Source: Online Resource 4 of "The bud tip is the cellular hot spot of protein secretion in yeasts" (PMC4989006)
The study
The authors use several microscopy methods to follow recombinant and native secreted proteins inside cells of the budding yeast Pichia pastoris and to study their release.

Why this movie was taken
It belongs to the long-term live imaging of growing and dividing cells (strain CBS7435) that constitutively make human serum albumin, a secreted protein, fused to the green fluorescent protein oxGFP. Cells sat on a 4% agarose pad in minimal medium under a confocal microscope. Fluorescence (488 nm laser) and bright field were recorded as z-stacks (22 steps of 0.3 µm) every 5 min for 3 h. This file is a single grey panel that looks like the bright-field channel, so it shows cell outlines and not the fusion protein; Online Resource 3 is probably the matching fluorescence movie. The caption states neither the channel nor the layer (the related figure uses layer 13). No clock or scale bar is visible in the frames supplied.

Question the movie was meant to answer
How do the cells grow and bud over the recording, as a reference for where the fluorescent protein is found over a cell cycle?

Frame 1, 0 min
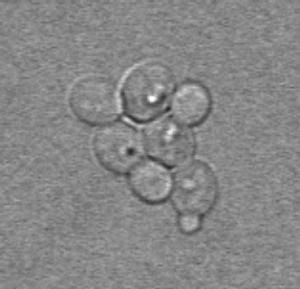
These are budding yeast, *Pichia pastoris*, which grow by building a daughter on the mother's surface. In budding yeasts generally, a cell committing to division polarises its actin and sends secretory vesicles to one site, where they deliver membrane and wall-making enzymes. The bud enlarges, receives a nucleus and is cut off by a septum. Secreted cargo such as the albumin–oxGFP fusion enters the ER and normally leaves through the Golgi and the same kind of vesicle traffic, so bud growth and secretion are linked. This movie supplies the growth timeline against which the fusion's location can be read; contrast here comes from refraction, so it says nothing about the fusion itself.

The cluster holds seven sizeable cell bodies at mixed cycle stages. The lowest large cell has clearly passed bud commitment: it carries one small bud, joined by a narrow neck, at the pole facing open agarose. Two smaller round bodies pressed against larger cells are probably large buds or recent daughters, but the outlines cannot show whether cytokinesis is complete. Several large cells contain compact refractile bodies, possibly lipid droplets or vacuole-associated granules. The outlines are smooth and rounded, consistent with intact, turgid cells; whether all are growing remains to be seen.

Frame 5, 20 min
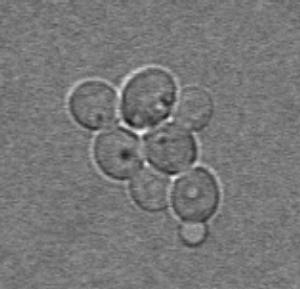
The bud on the lowest cell keeps enlarging while its mother barely changes size, so most of this pair's visible growth is going into the daughter. The bud widens steadily by about a quarter and lengthens slightly less, so its volume nearly doubles. The junction stays narrower than the mother, so expansion is confined to the bud, consistent with vesicles delivering membrane and wall enzymes there while turgor stretches the new wall. Bright field does not show the nucleus, but in the matching fluorescence movie the albumin–oxGFP ring, which probably outlines the nuclear envelope and its ER, is still in the mother and the bud has none, so the nucleus has not yet divided.

No other cell has visibly started a bud. The two small round bodies look fainter because the focus shifted, not because they lost contents, and they show no clear growth. Each has its own nuclear ring in the fluorescence movie, so both are past nuclear division and are probably daughters.

Granules in the uppermost and central cells change position within minutes, whereas the large one in the left-central cell stays near its place. The mobile ones could be lipid droplets or particles tumbling inside vacuoles; some of their appearing and fading is probably movement through the focal plane.

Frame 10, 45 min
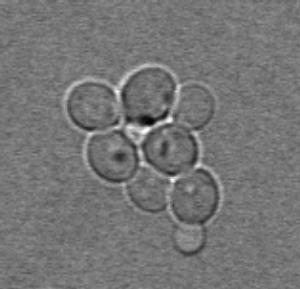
The uppermost cell is probably starting a bud at the pole facing its two central neighbours. From about 35 min its granules collect along that margin, and by 40–45 min they form a dense patch there, while a small, faintly outlined structure appears in the gap just outside. The gap widens as the left-central cell is displaced outward, as expected if a growing bud wedges between neighbours. The matching fluorescence movie already shows the albumin fusion in this gap by 30–35 min, so the bud may be about 10 min older than its outline. The granules could be lipid droplets or vacuole-associated bodies drawn or pushed toward the polarised site; secretory vesicles are too small to resolve here. A rearrangement of the crowded cells that only opens the space remains possible until a clear bud outline appears.

The lowest cell's bud keeps enlarging, about 15% wider and a quarter longer, while its mother stays nearly constant and the junction remains constricted. Growth therefore still goes mainly to the daughter, with no visible separation.

In the central cell the granule keeps changing place and shape, while the left-central cell's stays put, so their mobility differs from cell to cell.

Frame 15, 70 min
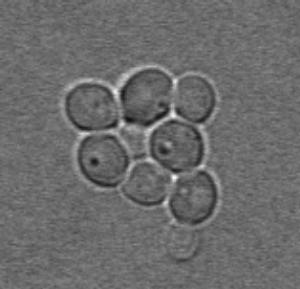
The new bud is now clear: it grows into the space between the two central cells and pushes them apart. Its far edge advances from the uppermost cell toward the small lower body, while the left-central cell shifts outward and the central cell moves the other way, which favours bud growth over simple rearrangement. Turgor stretching newly delivered wall probably supplies the force. The uppermost cell remains the likeliest mother, though no neck is resolved.

That cell's dense marginal patch fades by about 55 min, and granules then appear elsewhere inside it. The patch was therefore transient; dispersal, movement out of focus, or an optical effect of the emerging bud could each explain it.

The lowest cell's bud lengthens by about a third, mostly before 60 min, and remains against its mother; its fainter outline, probably from tilting out of focus, hides the neck and any septum. In the matching fluorescence movie the fusion's nuclear ring lies near the neck by 65 min, and by 70 min a second ring is appearing inside the bud. The nucleus is therefore probably dividing as bud growth tails off. In *Saccharomyces cerevisiae* the nucleus likewise enters a bud that has nearly reached full size (PMC8627559).

The left-central granule crosses its cell between 60 and 70 min, so it is not permanently anchored.

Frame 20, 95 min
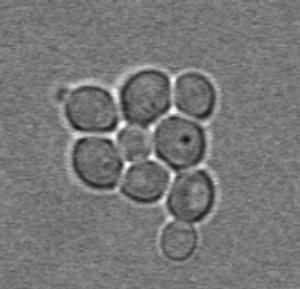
The upper-left cell has now started a bud at its outer pole, facing open agarose. A faint swelling at about 80–85 min becomes a distinct nub by 90–95 min, roughly a fifth of the mother's width. It stays at one place as it emerges, as expected if secretion has polarised to a single site, although debris would be hard to exclude from one frame alone.

The central bud keeps widening, and the gap between its two central neighbours has grown by about a third since 70 min. The uppermost cell now tapers onto this bud, strengthening the case that it is the mother. The central cell's angular outline suggests that growing, turgid cells are pressing on one another.

The lowest cell's bud is back in focus, still against its mother, and has hardly enlarged since 70 min. Nuclear division coincides with this halt: at 75 min the matching fluorescence movie shows one fusion-lined ring in the mother and one in the bud, joined by a thin strand through the neck, and by 80 min the two lie far apart. Septation remains unresolved. A large pale compartment, probably a vacuole, becomes conspicuous in the mother over the same period.

The central cell's granule crosses to the opposite side between 80 and 95 min, so it remains mobile.

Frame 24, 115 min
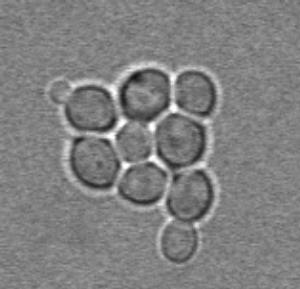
The upper-left cell's outgrowth is now clearly a bud: it roughly doubles in width in 20 min, to over two-fifths of the mother's width, while staying at the same pole. Debris would not expand this way, and the matching fluorescence movie shows the albumin fusion inside it from 100 min. The mother hardly changes size, so visible growth is again directed into the daughter, probably by continued polarised secretion; if the bud is roughly spherical, its volume rises several-fold.

The central bud widens more slowly, by perhaps a tenth, and fills the space between its neighbours with a more angular outline, as expected for a turgid bud growing in confinement. The lowest cell's bud no longer enlarges and stays attached or touching, without visible separation.

By 110–115 min, dense material lies at the uppermost cell's outer margin, opposite its presumed bud, around a paler interior that could be a vacuole; it lies apart from the brightest nuclear ring in the fluorescence movie. Such patches therefore also form away from growth, which weakens my earlier link between marginal granules and the polarised site. The central and left-central granules still move and change in contrast, partly through focus.

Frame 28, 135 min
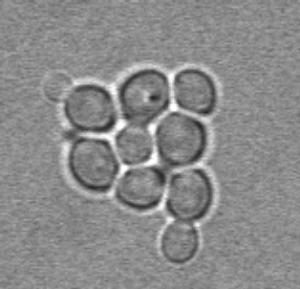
Two further cells may be starting buds. Between the left-central and upper-left cells, a small dark body is faint at 130 min and distinct at 135 min, at the outer end of their shared boundary. The left-central cell is the likelier mother, because the upper-left cell already carries a bud. At the central cell's lower pole, dense material gradually fills the corner between its neighbours while the small lower body shifts outward, as an emerging bud pushing in there would cause. Neither has a clear outline, and neither shows the albumin fusion in the matching fluorescence movie. They could be buds lying outside the imaged layer, as the upper-left bud was when it first appeared dark, but debris remains possible.

The upper-left cell's bud widens by roughly a third to two-fifths, to over half its mother's width, so polarised growth probably continues; its faint outline reflects defocus.

The central bud barely widens, but the uppermost cell now visibly narrows into it through a short bridge, strengthening its identity as mother. Inside that mother, a pale ring, perhaps a vacuole, gives way to one compact dark granule by 135 min. The lowest bud is essentially unchanged and still touching its mother, consistent with growth having stalled.

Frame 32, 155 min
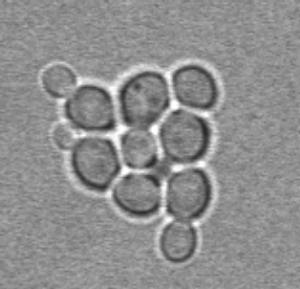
The left-central cell has probably launched a bud at its outer pole. The small dark body seen there at 135 min enlarges steadily and by 155 min is a rounded, outlined structure about two-fifths of the neighbouring cells' width. At 155 min it turns from dark to pale and, in the matching fluorescence movie, the albumin fusion appears in it at the same step. It has therefore come into the imaged layer, and being a cell body it is not debris. The upper-left cell also touches it, but that cell's existing bud is still enlarging slightly, by about a tenth to roughly two-thirds of its mother's width, making a second simultaneous bud less likely.

A second bud is probably growing in the corner below the central cell. The dense material becomes a compact, angular body while the small lower body and central cell move apart, as turgor-driven growth in a confined space would cause. It still shows no fusion, so it probably lies outside the imaged layer. Its mother is less certain than I suggested: no neck is visible, and the small lower body and the lowest cell also touch it.

The central and lowest buds barely enlarge and remain against their mothers. The uppermost cell's large granule fades by 145 min and a smaller one appears elsewhere, consistent with movement through focus.

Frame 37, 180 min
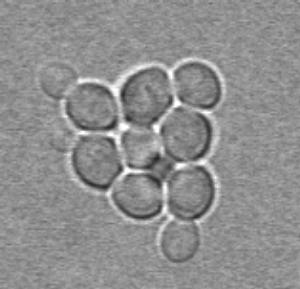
The corner bud keeps growing among its confining neighbours: its angular body becomes broader and clearer, as the small lower body and central cell shape the space it can fill. Its mother remains unresolved. The left-central cell's bud widens by about a third until about 170 min, then nearly vanishes as focus shifts, so its later growth cannot be read. The upper-left bud widens by only about a tenth up to 170 min, slower than when it was small; its last frames are too defocused to judge.

The lowest pair shows no new sign of separating. The mother's margin looks bolder at the neck at 175–180 min, but the whole field changes focus then and a dark margin was already there long before, so this does not date a septum. The daughter keeps its size and stays in contact, and neither partner has clearly started another bud. Touching therefore cannot be taken to mean undivided.

The small lower body looks nearly a tenth wider, but several neighbours' outlines broaden almost as much with the focus, so growth in this interval is not established. The uppermost cell's dark marginal patch at 175 min is gone by 180 min, again showing that such patches are transient.

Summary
Budding yeasts grow by directing membrane and wall-making enzymes to one site, where turgor expands a daughter; secreted cargo normally uses related vesicle traffic. Here the lowest cell was already budded at 0 min. Its bud roughly doubled in length by 70 min, then stopped while staying in contact; the matching fluorescence movie shows its nucleus dividing through the neck at 70–75 min. The uppermost cell probably began a bud between about 30 and 45 min; this became clear by 70 min, pushed its neighbours apart and slowed after about 95 min. The upper-left cell budded at 80–85 min, and its bud reached about two-thirds of the mother's width by 155 min. Two later buds probably appeared by 135 min: one at the left-central cell's outer pole, and one in the corner between the central cell, the small lower body and the lowest cell, mother unresolved. Mothers changed little in size, whereas the two smaller, unbudded-looking bodies enlarged modestly. Separation was never clearly seen.

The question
The movie answers partly. The cells stay intact and keep budding: one bud is present at the start, and up to four more appear over 3 h, at staggered times. The three best-resolved buds grow fastest while small and then slow, with growth concentrated in the daughter. The upper-left cell shows emergence and enlargement best (80–155 min; compare 95, 135 and 155 min), and the lowest pair shows enlargement followed by the plateau (0–70, then to 180 min). No cell is clearly followed from one bud emergence to its next, so cycle length cannot be read. Bright field alone shows neither nuclei nor the fusion, but Online Resource 3 shows the same cells. There the fusion marks rings that are probably nuclear envelope and its ER, plus peripheral and scattered signal; it is already in the lowest cell's small bud at 0 min, and it appears in the upper-left and left-central buds once they reach the imaged layer. Cytokinesis is not visible in either movie.

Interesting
Bud growth stalls at nuclear division: the lowest bud stops enlarging at about 70 min, just as the second nuclear ring appears in it. In *Saccharomyces cerevisiae* the nucleus also enters a bud near its maximal size (PMC8627559), so the stall is probably the normal end of bud growth. More striking is that mother and daughter then stay in contact for over 100 min and neither clearly buds again. They may have divided and still adhere, since separation needs enzymes that digest the septum (PMC4884668), or be slowed by minimal medium or light. The stall and its timing are fairly certain, the cause of the long pause is not. Septin and wall markers, at varied light doses, would test this.

The central bud emerges into a crowded interior although its probable mother also faces open agarose, so internal landmarks may outrank free space. Confidence is low from one example. Bud-scar staining and bud-site mutants could test this, and osmotic shifts could test whether turgor drives the displacement of neighbours.

Large granules move, fade and reappear within minutes, and marginal patches form both near and opposite the growth site. They may be lipid droplets or vacuolar particles. Movement is likely, identity uncertain, and focus contributes. Lipid-droplet and vacuole dyes with fast z-stacks would distinguish them.

